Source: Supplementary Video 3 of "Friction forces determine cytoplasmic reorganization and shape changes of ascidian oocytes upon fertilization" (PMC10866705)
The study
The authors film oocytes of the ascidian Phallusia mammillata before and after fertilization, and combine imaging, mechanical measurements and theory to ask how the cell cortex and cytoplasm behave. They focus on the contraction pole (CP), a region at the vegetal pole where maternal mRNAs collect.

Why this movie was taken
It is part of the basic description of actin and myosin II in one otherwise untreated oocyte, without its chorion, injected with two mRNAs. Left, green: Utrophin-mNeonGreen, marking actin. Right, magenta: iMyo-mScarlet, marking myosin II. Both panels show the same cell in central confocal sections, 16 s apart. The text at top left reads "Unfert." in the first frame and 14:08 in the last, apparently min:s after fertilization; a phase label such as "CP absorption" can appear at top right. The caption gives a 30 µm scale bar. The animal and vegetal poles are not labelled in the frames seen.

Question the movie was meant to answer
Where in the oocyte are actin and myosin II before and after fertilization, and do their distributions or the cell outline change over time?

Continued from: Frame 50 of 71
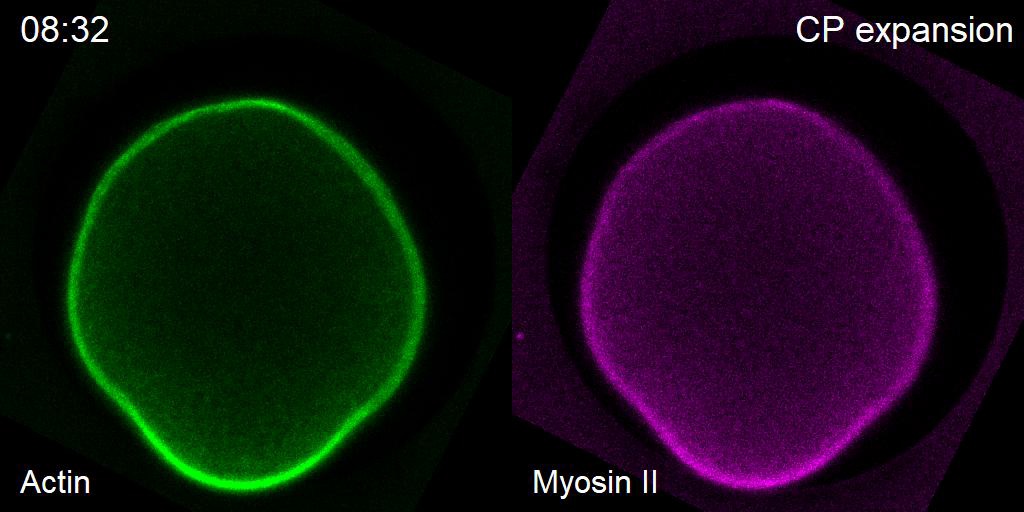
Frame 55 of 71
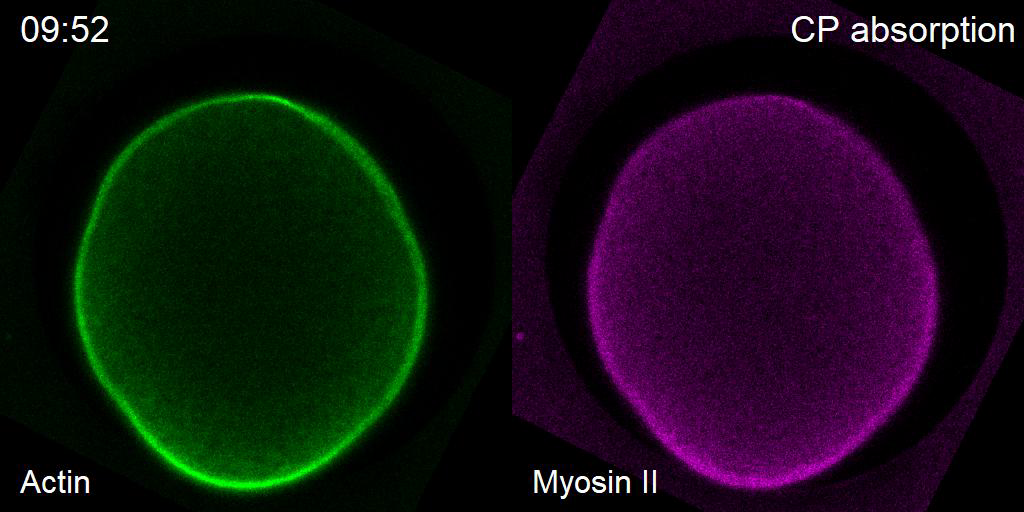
The egg is beginning to absorb its contraction pole by filling in the neck rather than pulling the tip back. The neck is most concave around 09:04, still faintly so at 09:36 and almost straight by 09:52, the right side slightly ahead of the left, so pole and shoulders merge into one broad vegetal end. The tip does not retreat: the egg narrows by about 2% and lengthens by about 1%. Cytoplasm is therefore probably being squeezed vegetally from the equator.

Utrophin stays enriched at the pole but begins to dim, and myosin II drops there by about 15%. Tension rising in the cortex above, or a stiff layer beneath the pole relaxing, would fit better than renewed contraction of the cap.

The animal focus meanwhile peaks and starts to disperse: actin and myosin II at the animal peak are highest around 09:04–09:20 and fall by 09:52. Both upper flanks become slightly concave at the sites that had already flattened, without a myosin band and without shifting along the cortex. Focal contraction at the pole probably shaped this region, perhaps for polar body emission, although no polar body lies in the section.

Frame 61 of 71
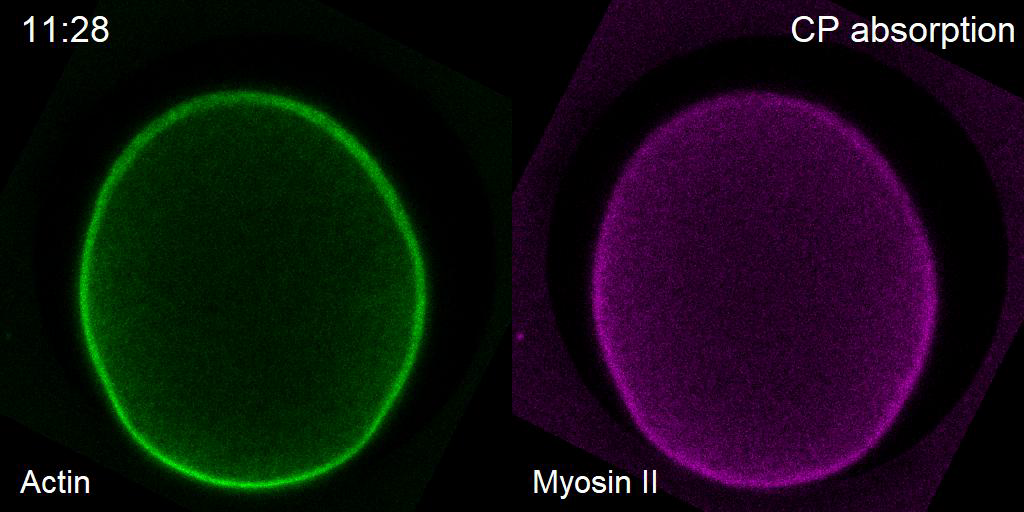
The egg is absorbing its contraction pole by broadening the whole vegetal end. From 09:52 to 11:28 the tapered pole becomes a wide, blunt base with rounded corners. The flattened flanks that marked the old neck slide away from the pole, from about a quarter to nearly a third of the pole-to-pole arc. The egg narrows by about 2% at its widest and its length hardly changes. Cytoplasm is therefore probably moving from the equatorial region into the space beside the old pole.

The Utrophin-rich vegetal layer thins and dims, the actin haze above it fades, and myosin II at the pole falls to about the level of the flanks. Renewed cap contraction is thus an unlikely driver; a softening pole yielding to tension above it fits better, though a relaxing layer beneath is equally possible.

At the animal end the focus of actin and myosin II has dispersed by about 10:24, and the peak disappears. Its brief life at the animal pole fits a cortical event tied to meiosis, but no polar body appears in the section to confirm it. The upper flanks become convex again roughly where they had flattened, so this deformation relaxes rather than travelling toward the vegetal pole. The animal actin rim later looks thicker but more diffuse, from rebuilding cortex or a tilted surface.

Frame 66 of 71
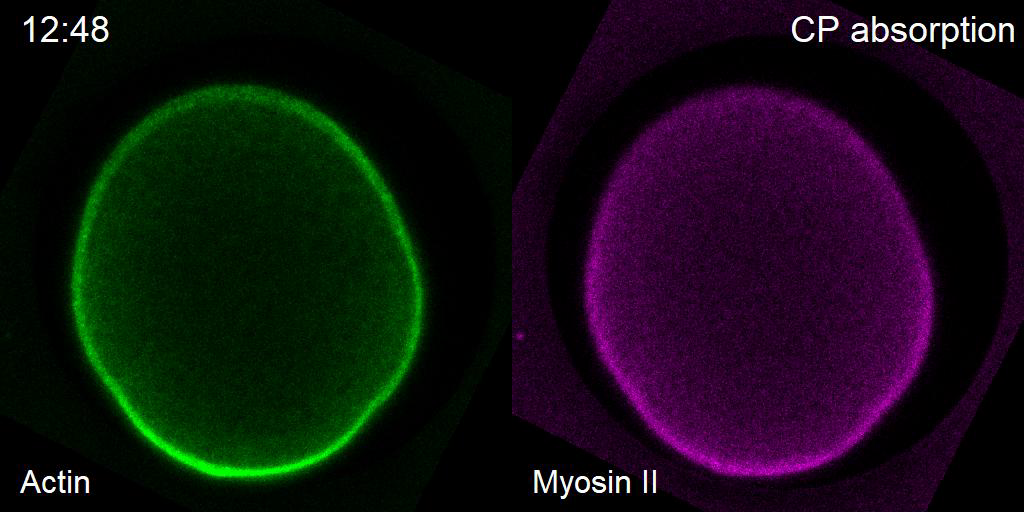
The egg's vegetal cortex is re-arming with actomyosin, so absorption of the contraction pole now gives way to a second, milder round of contraction. The egg first elongates to its greatest extent in the movie, about 17% longer than wide at 12:00–12:16. It then shortens by about 3% and widens by about 2% by 12:48. From 12:16 Utrophin brightens over the vegetal cap by roughly a third, and myosin II gains nearly as much there, while the animal rim becomes dimmer and more diffuse.

This repeats, more weakly, the order seen after fertilization: animal actin loss with elongation, then a vegetal cap with shortening. A contracting vegetal cap would probably do this, pushing cytoplasm back toward the equator. Vegetal-directed cortical flow would explain gain below and loss above, though local assembly and disassembly would too.

The lower flanks, already flat where the old neck had been, move farther from the pole until about 12:00. As the cap brightens they draw back toward the pole and become slightly indented. They therefore probably mark the edge of the contracting cap, as the straight flanks did in the first round.

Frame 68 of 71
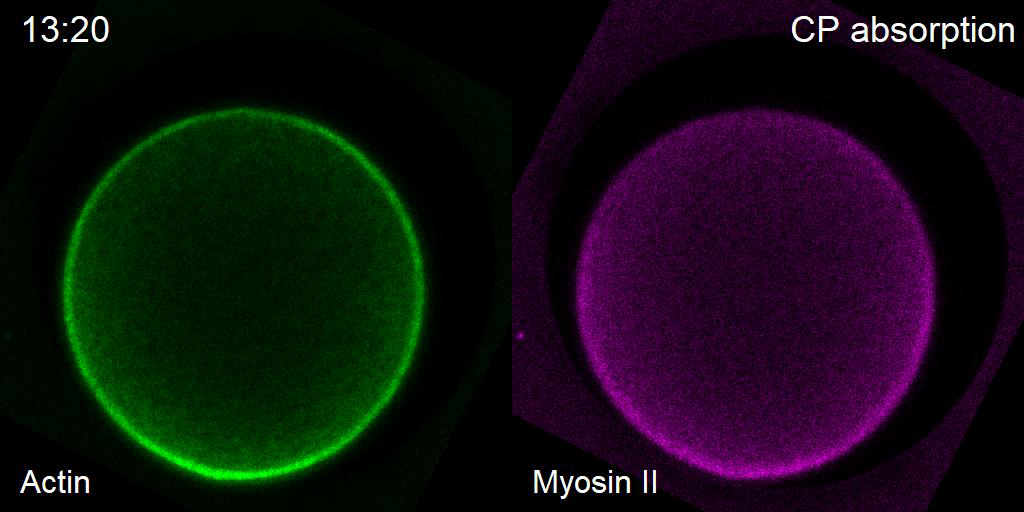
The egg is rounding up quickly, completing most of the absorption of its contraction pole. In 32 s it shortens by about 5% and widens by about 3%, as constant volume requires, leaving it only slightly longer than wide. The lower-flank indentations are gone by 13:04, and the remaining elongation falls over both steps, so cytoplasm is probably returning to the equator.

The rounding begins while the renewed vegetal cap is near its strongest: the Utrophin-rich arc narrows and dims only slightly, and myosin II keeps most of its vegetal enrichment. A contracting cap could therefore drive it, as the first cap shortened the egg between 01:36 and 02:40. Cortical tension evening out, or a stiff vegetal layer finally relaxing, could also release the shape, and intensity alone cannot separate these.

The animal rim becomes thinner and sharper without brightening, so it is better defined but not yet rebuilt. Unlike the first round, no cone or neck forms beneath this weaker cap. Near-roundness with the markers still polarized means that their distribution alone does not set the outline.

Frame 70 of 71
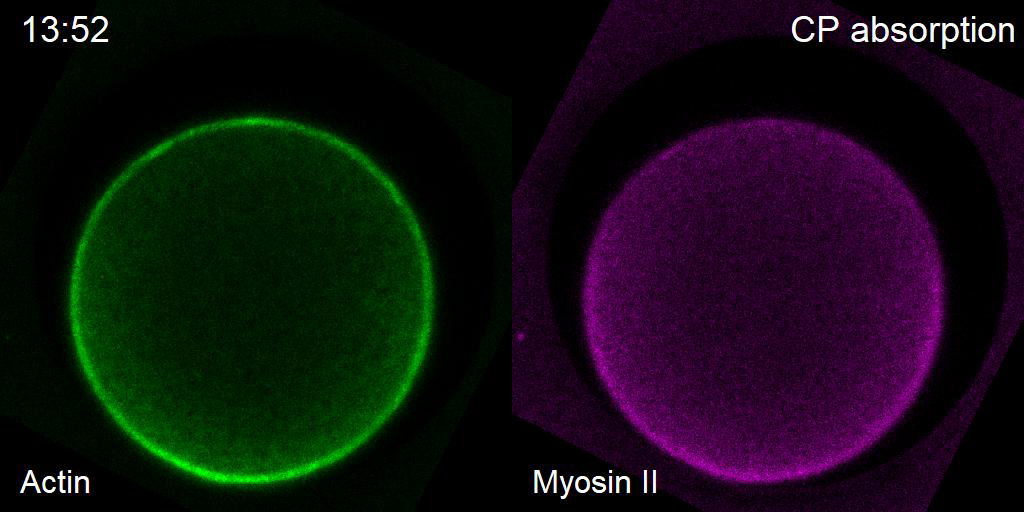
The egg has essentially finished absorbing its contraction pole, and the vegetal end is now part of a nearly circular outline. In 32 s the egg shortens by a further 1–2% and widens by about 1%, a slower continuation of the earlier rounding. Cytoplasm has probably redistributed until cortical tension is close to even around the cell.

The cortex is also becoming less polarized. Utrophin's vegetal arc thins and dims slightly while the animal rim stays continuous and brightens a little, and myosin II's vegetal bias softens into a broad peripheral signal. Local disassembly vegetally with rebuilding animally would do this, as would relaxation of a compacted cap that lets its material spread back; without cortical landmarks I cannot separate them. Some vegetal actin enrichment remains, so the egg regains its resting shape before its resting actin distribution.

The upper shoulders show slight flattening and patchy actin, too small to call a new deformation, and no polar body is visible.

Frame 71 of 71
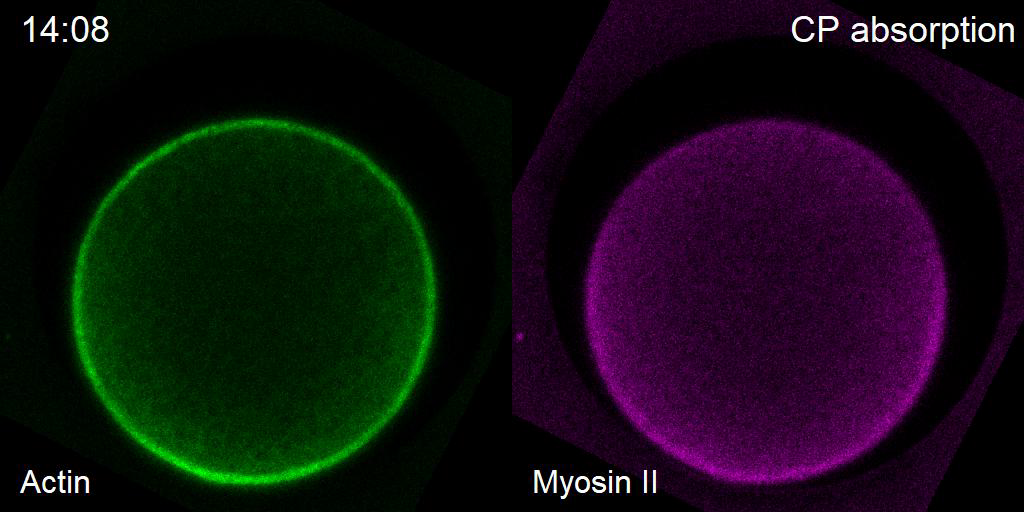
The egg has settled into its rounded shape: over these 16 s its length and width do not measurably change, so the fast rounding that followed 12:48 has ended. Cortical tension is probably nearly even again, leaving no net drive to move cytoplasm.

The cortex has not fully reset, however. Utrophin still marks a brighter vegetal arc, about 1.7 times the thin, continuous animal rim, and myosin II at the edge keeps a similar vegetal bias over its broad peripheral signal. In the unfertilized egg this difference was only about 20–30%, part of it possibly optical. A round cell with residual polarity suggests that the remaining enrichment is too weak, or too inactive, to deform it; slow actin turnover or continued local assembly could each maintain it. In the ascidian *Ciona*, F-actin likewise persists at the vegetal cortex for up to about 30 minutes after fertilization (PMC8884010).

The slight flattening of the upper shoulders persists, so it is probably real, but it does not grow. Whether it precedes another deformation cannot be told, because the movie ends here. No polar body appears in this section.

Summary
The egg reshapes itself when its actomyosin cortex becomes polarized. Before fertilization it is round and steady, with a continuous actin rim and mostly cytoplasmic myosin II, both only mildly graded. An actin gap opens on one upper shoulder at 00:16. Until about 02:56 actin and myosin II are then lost from the animal side and concentrate in a shrinking vegetal cap. The egg first elongates (10% longer than wide at 01:04), then becomes squat (02:40), as expected if a contracting cap displaces cytoplasm. From about 03:12 the contraction pole bulges outward while its actin layer thins and, from about 05:00, myosin II declines; its flanks are clearly concave by 07:44. Tension elsewhere or a buckling layer beneath could drive this. Meanwhile actin and myosin II gather briefly at the animal pole (about 07:12–09:52). From 09:20 the neck fills, and the base is broad by 11:28. A weaker second vegetal cap forms from 12:16, as the egg passes its greatest elongation, and the egg is nearly round by 14:08.

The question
The movie answers clearly where the markers are in central section and that both distribution and outline change. Actin starts cortical and myosin II largely cytoplasmic, with a faint rim (frame 1). Both then form a vegetal cap (frames 13–21). Myosin II falls during pole expansion but is still about 1.6 times the flank level at the tip when the pole is largest (frame 50); it loses its vegetal bias by frame 61, while some actin bias remains. Both rise again (frames 64–66) and partly persist in the rounded egg (frame 71). The movie only partly addresses mechanism: it shows neither tension nor the subcortical layer, cannot separate flow from local turnover, and covers one egg. The study's companion movies help. Eggs given latrunculin B or overexpressing CaMypt, expected to lower myosin activity, form no labelled contraction pole, whereas a nocodazole-treated egg still does. In another egg the mitochondria-rich myoplasm folds beneath the cap by 02:08, consistent with buckling.

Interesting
First, a focus of actin and myosin II appears at the animal peak, is strongest near 09:04 and is gone by about 10:24, while both upper flanks flatten at fixed positions. It probably accompanies first polar body emission, which companion eggs show at about 05:30–09:00, but no polar body is in this section. It does not look like the starfish surface contraction wave, where a myosin band travels from the vegetal to the animal pole (PMC5636809). Confidence is high for the focus, moderate to low for the meiotic link. A labelled spindle, volumetric imaging and a RhoA activity reporter would test it.

Second, a haze of actin above the cap, densest at about 03:00–03:45, has a weaker myosin II counterpart that peaks later, near 04:30. Actomyosin may extend or be shed inward, perhaps loading the subcortical layer. Confidence is low, because the saturated cap could blur into this region. Volumetric imaging with unsaturated exposure and photoactivated actin would test its origin.

Third, elongation, animal dimming and a new vegetal cap recur around 12:00–12:48, followed by rapid rounding. This repeats the first contraction at lower strength, and in a companion egg vegetal actin also rises again, near 13:00. Confidence is moderate for a second contractile pulse, low for its trigger. Longer movies with calcium imaging, laser ablation and acute Rho-kinase inhibition would test timing, tension and motor dependence.

